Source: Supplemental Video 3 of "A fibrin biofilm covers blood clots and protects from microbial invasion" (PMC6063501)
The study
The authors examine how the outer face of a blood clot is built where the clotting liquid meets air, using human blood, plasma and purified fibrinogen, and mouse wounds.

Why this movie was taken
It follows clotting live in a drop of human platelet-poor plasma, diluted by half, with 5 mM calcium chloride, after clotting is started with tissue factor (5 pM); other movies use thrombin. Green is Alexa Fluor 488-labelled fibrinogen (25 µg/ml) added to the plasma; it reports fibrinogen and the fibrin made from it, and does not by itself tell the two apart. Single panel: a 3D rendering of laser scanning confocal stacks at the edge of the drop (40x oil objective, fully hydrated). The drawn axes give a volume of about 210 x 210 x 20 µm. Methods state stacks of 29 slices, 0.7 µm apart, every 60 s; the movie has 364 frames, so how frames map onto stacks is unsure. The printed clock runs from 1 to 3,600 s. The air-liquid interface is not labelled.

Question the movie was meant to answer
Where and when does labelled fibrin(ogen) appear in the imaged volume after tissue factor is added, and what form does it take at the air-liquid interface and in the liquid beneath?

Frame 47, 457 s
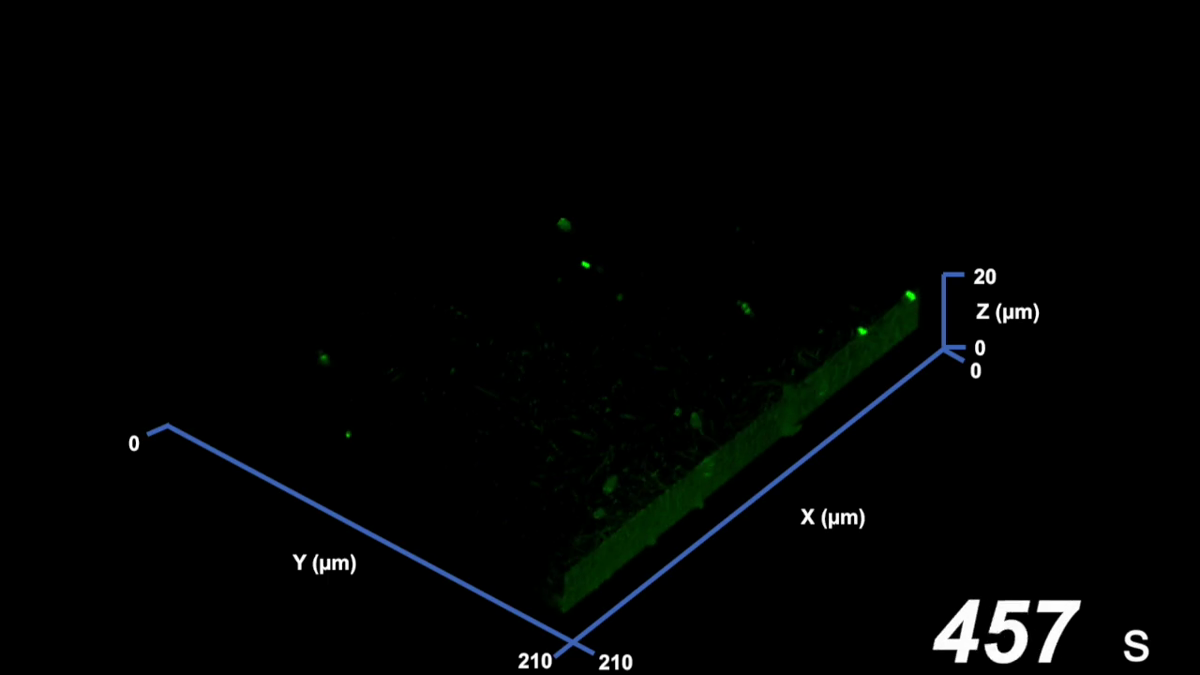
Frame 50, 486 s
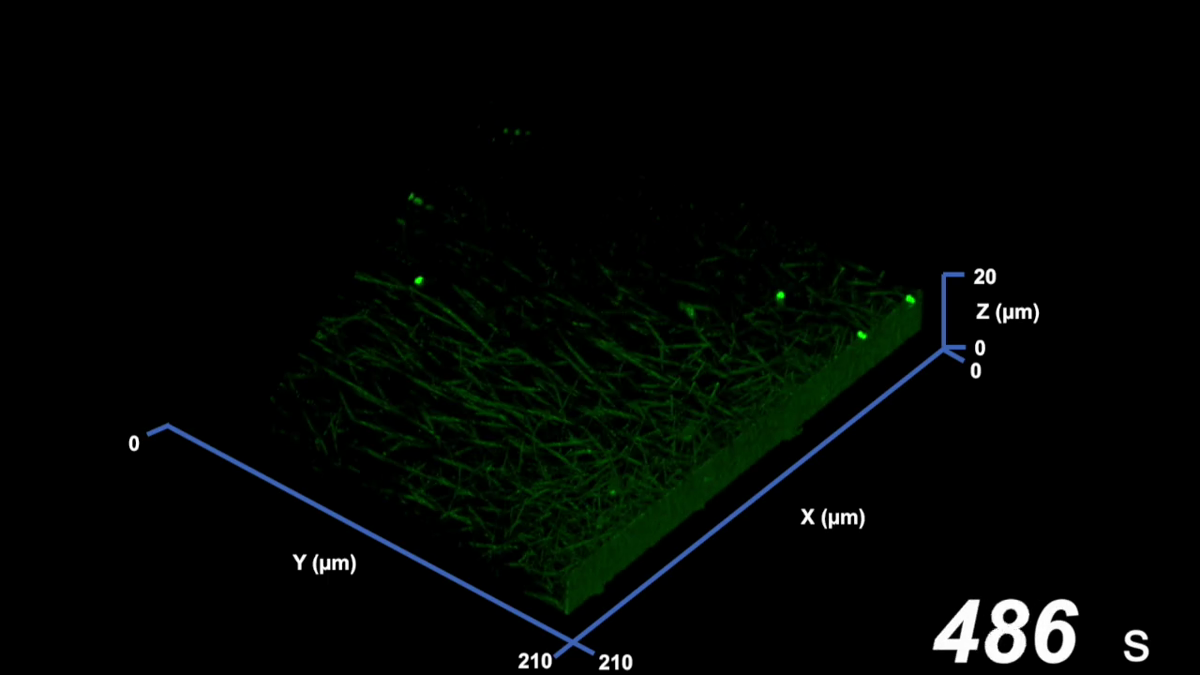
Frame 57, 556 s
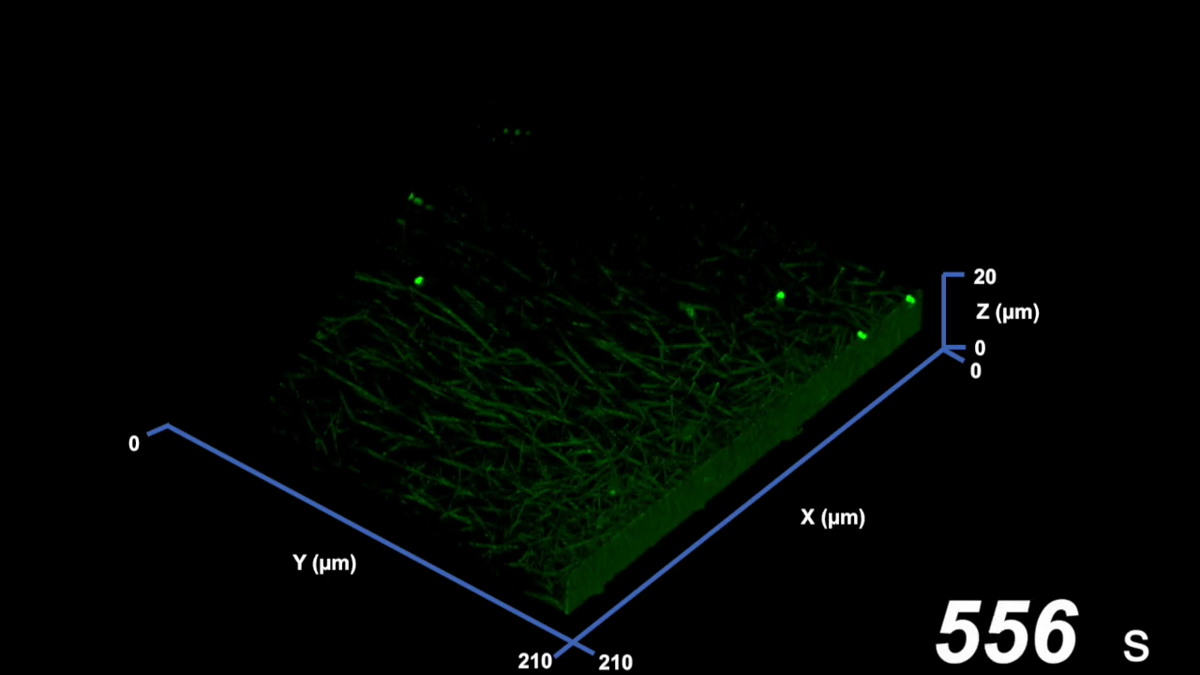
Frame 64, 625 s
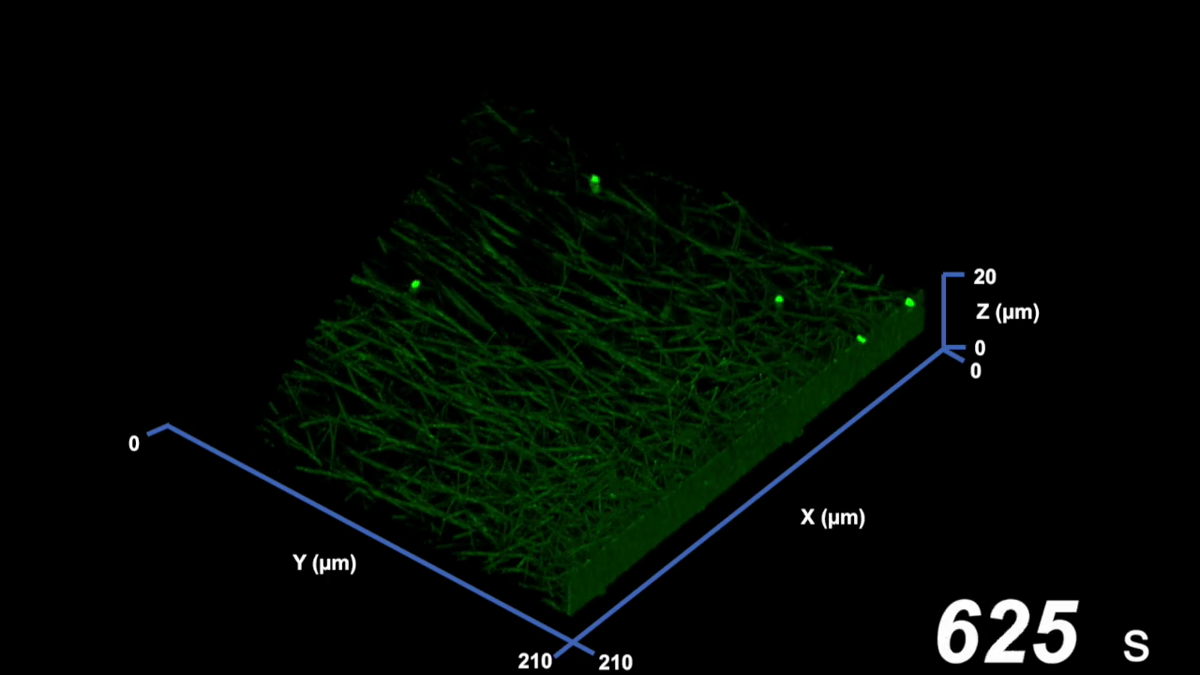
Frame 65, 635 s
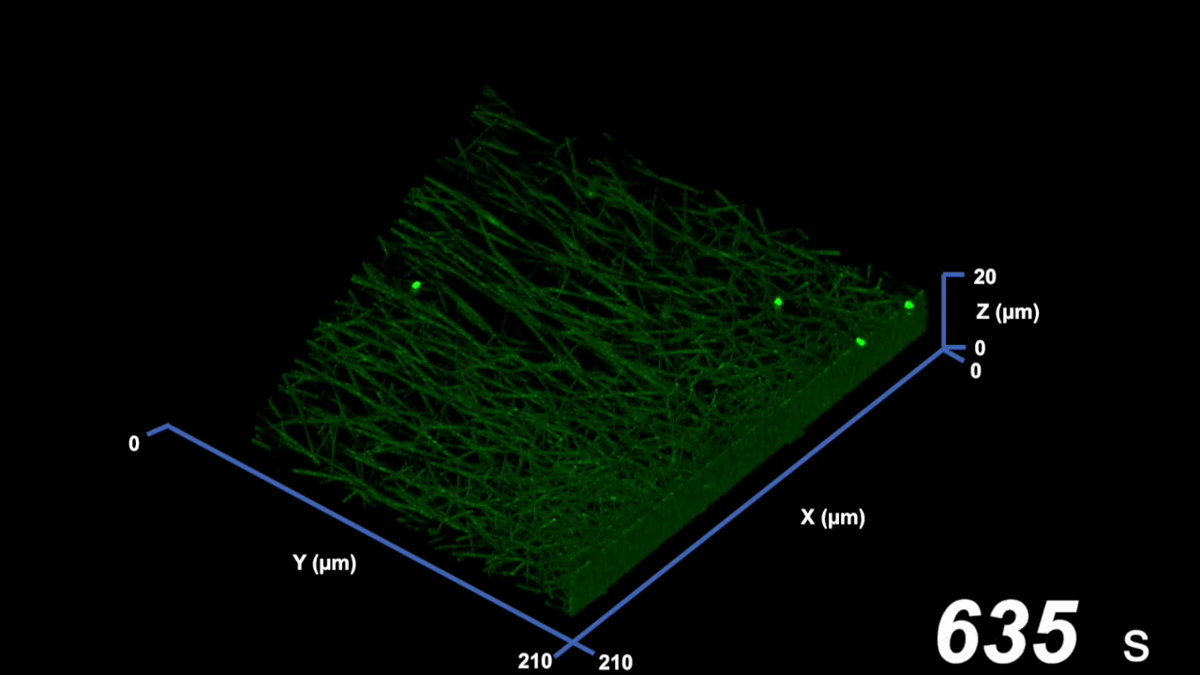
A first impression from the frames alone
A continuous labelled sheet covers the drop edge in one scan interval, before any bulk fibre is visible, and stays smooth. Seen: the faint, broken band of the first scans becomes an unbroken, smooth sheet more than four times brighter at 279 s. The liquid still shows only particles at 407 s; short fibres appear at 417 s and a mesh by 486 s, when the sheet is nearly at its final brightness. Known: fibrinogen is surface-active, and little thrombin is needed to begin fibrin formation. Inference: the interface concentrates fibrinogen, so the first thrombin makes a two-dimensional film there while the bulk remains below the level needed for visible fibres. The sheet never visibly turns into fibres in the hour, so this looks like a separate form of fibrin(ogen) rather than an early stage of the network. The label cannot show whether the film is fibrin.

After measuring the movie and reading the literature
Clot skin forms before the fibre mesh
In one movie of clotting human plasma, and in two sister movies, a labelled fibrin(ogen) skin covers the drop edge before fibres appear in the liquid, as the source paper already reports; in one of the three, that skin looks fibrous for a few scans before it turns smooth.

What could not be tested comes first: nothing in this movie measures thrombin, blocks it, or tells fibrin from fibrinogen, so the cause of the film's sudden appearance is inferred.

What is seen is simple. In one drop of human plasma started with tissue factor, the edge first carries a patchy, faint band. Between the scans at 209 and 279 s it becomes unbroken: covered pixels rise from 48% to 98% and median brightness from 4 to 27, about 60% of the final value. The liquid holds only particles until short fibres appear at 417 s and a mesh at 486 s. The order is firm. The abruptness is less so: the fold-change is 2.8 to 6.8 depending on the strip, and the edge creeps outward meanwhile. The sheet stays smooth for the hour.

Film before fibres holds in 3 of 3 polymerising movies. Of three movies without polymerisation, fibrinogen alone and GPRP-treated plasma grow slower sheets, and untreated plasma gathers particles with a haze but no smooth sheet. Against a simple reading, those two slow sheets reach rendered values of 31 and over 90, equal to or above this one. Display scaling is unknown, so speed supports polymerisation, but brightness does not.

The source paper reports the order in words and shows stills of this experiment, shows finished tissue-factor films, plots accumulation with and without polymerisation, and removes the film with oil, petroleum jelly or Tween-20. The finding is real and already in print.

The first reader's last step, that the film is a separate form and not an early fibre stage, does not hold everywhere. In Movie 1 the sheet is covered in fine fibre-like streaks at about 972 to 1,181 s, while the liquid behind is almost free of fibres, and then fills in. Texture spread rises from 0.21 to 0.27 and falls to about 0.10, and the pattern repeats between scans (r=0.65 to 0.85). This is 1 of 3 movies. The rise is small, a coherence score does not pick it out, and the streaks may lie just behind the film, whose inner face the paper already shows to be fibrous. I found no mention of such a stage in a word search of the paper. Raw plasma stacks, cut parallel to the surface, would show whether the fibres lie in the film or behind it.

Particles holding still on the sheet before the bulk gels also occurs without thrombin, so it does not show early gelling.

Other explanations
1. Adsorbed fibrinogen alone makes the 279 s sheet (about 20%). For: the label cannot tell, and Movie 6 reaches a similar rendered value with no thrombin. Against: it takes tens of minutes there, and plasma alone shows no smooth sheet.
2. Edge motion, stack position or render threshold makes an existing sheet appear suddenly (about 10% as sole cause, about 60% that it adds). For: the edge moves then and low values look clipped. Against: the sheet keeps brightening as motion slows.
3. The sheet is the cut face of the imaged volume (under 3%). Against: it moves with the drop, carries particles and is present when the bulk is black.
4. The interface gels first (untestable here). Sheet pattern repeats at r=0.97 at 348 s while bulk r is at most 0.08 until 486 s, but without thrombin the Movie 6 sheet pattern also repeats (r 0.75-0.99 from 477 s), so this shows trapping only.
5. Bulk fibres below detection at 279 s: not excluded; raw stacks are needed.

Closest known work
PMC6063501 (source; text passages and figures opened): same movie, order and explanation, with controls. Left over: scan-by-scan timing for tissue factor, and the fibrous stage in Movie 1; its fibrous inner film face in SEM (Figure 3E) is the nearest match, but static. PMC10503960 (passages opened): clot-surface fibrin films near biomaterials, thickness and density; the passages read do not give the live order of film and fibres. PMC6063499 (commentary; tried, not available). PMC8260279 (search opening only): fibrin monomers on solid surfaces, not air.

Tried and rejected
Early gelling of the interface: the no-thrombin sheet behaves alike. Coherence as a fibre score: does not separate fibrous from smooth sheets, since the smooth main sheet scores higher (0.53-0.60). Strip brightness as a sheet detector in Movie 8: fooled by haze and particles. Fixed columns: contaminated by axes. Best-band offsets in a check wander once fibres fill the bulk, so late sheet values come from checks. A fibrous stage in the main movie: sought, not found. Five searches found only the source and one related film paper.

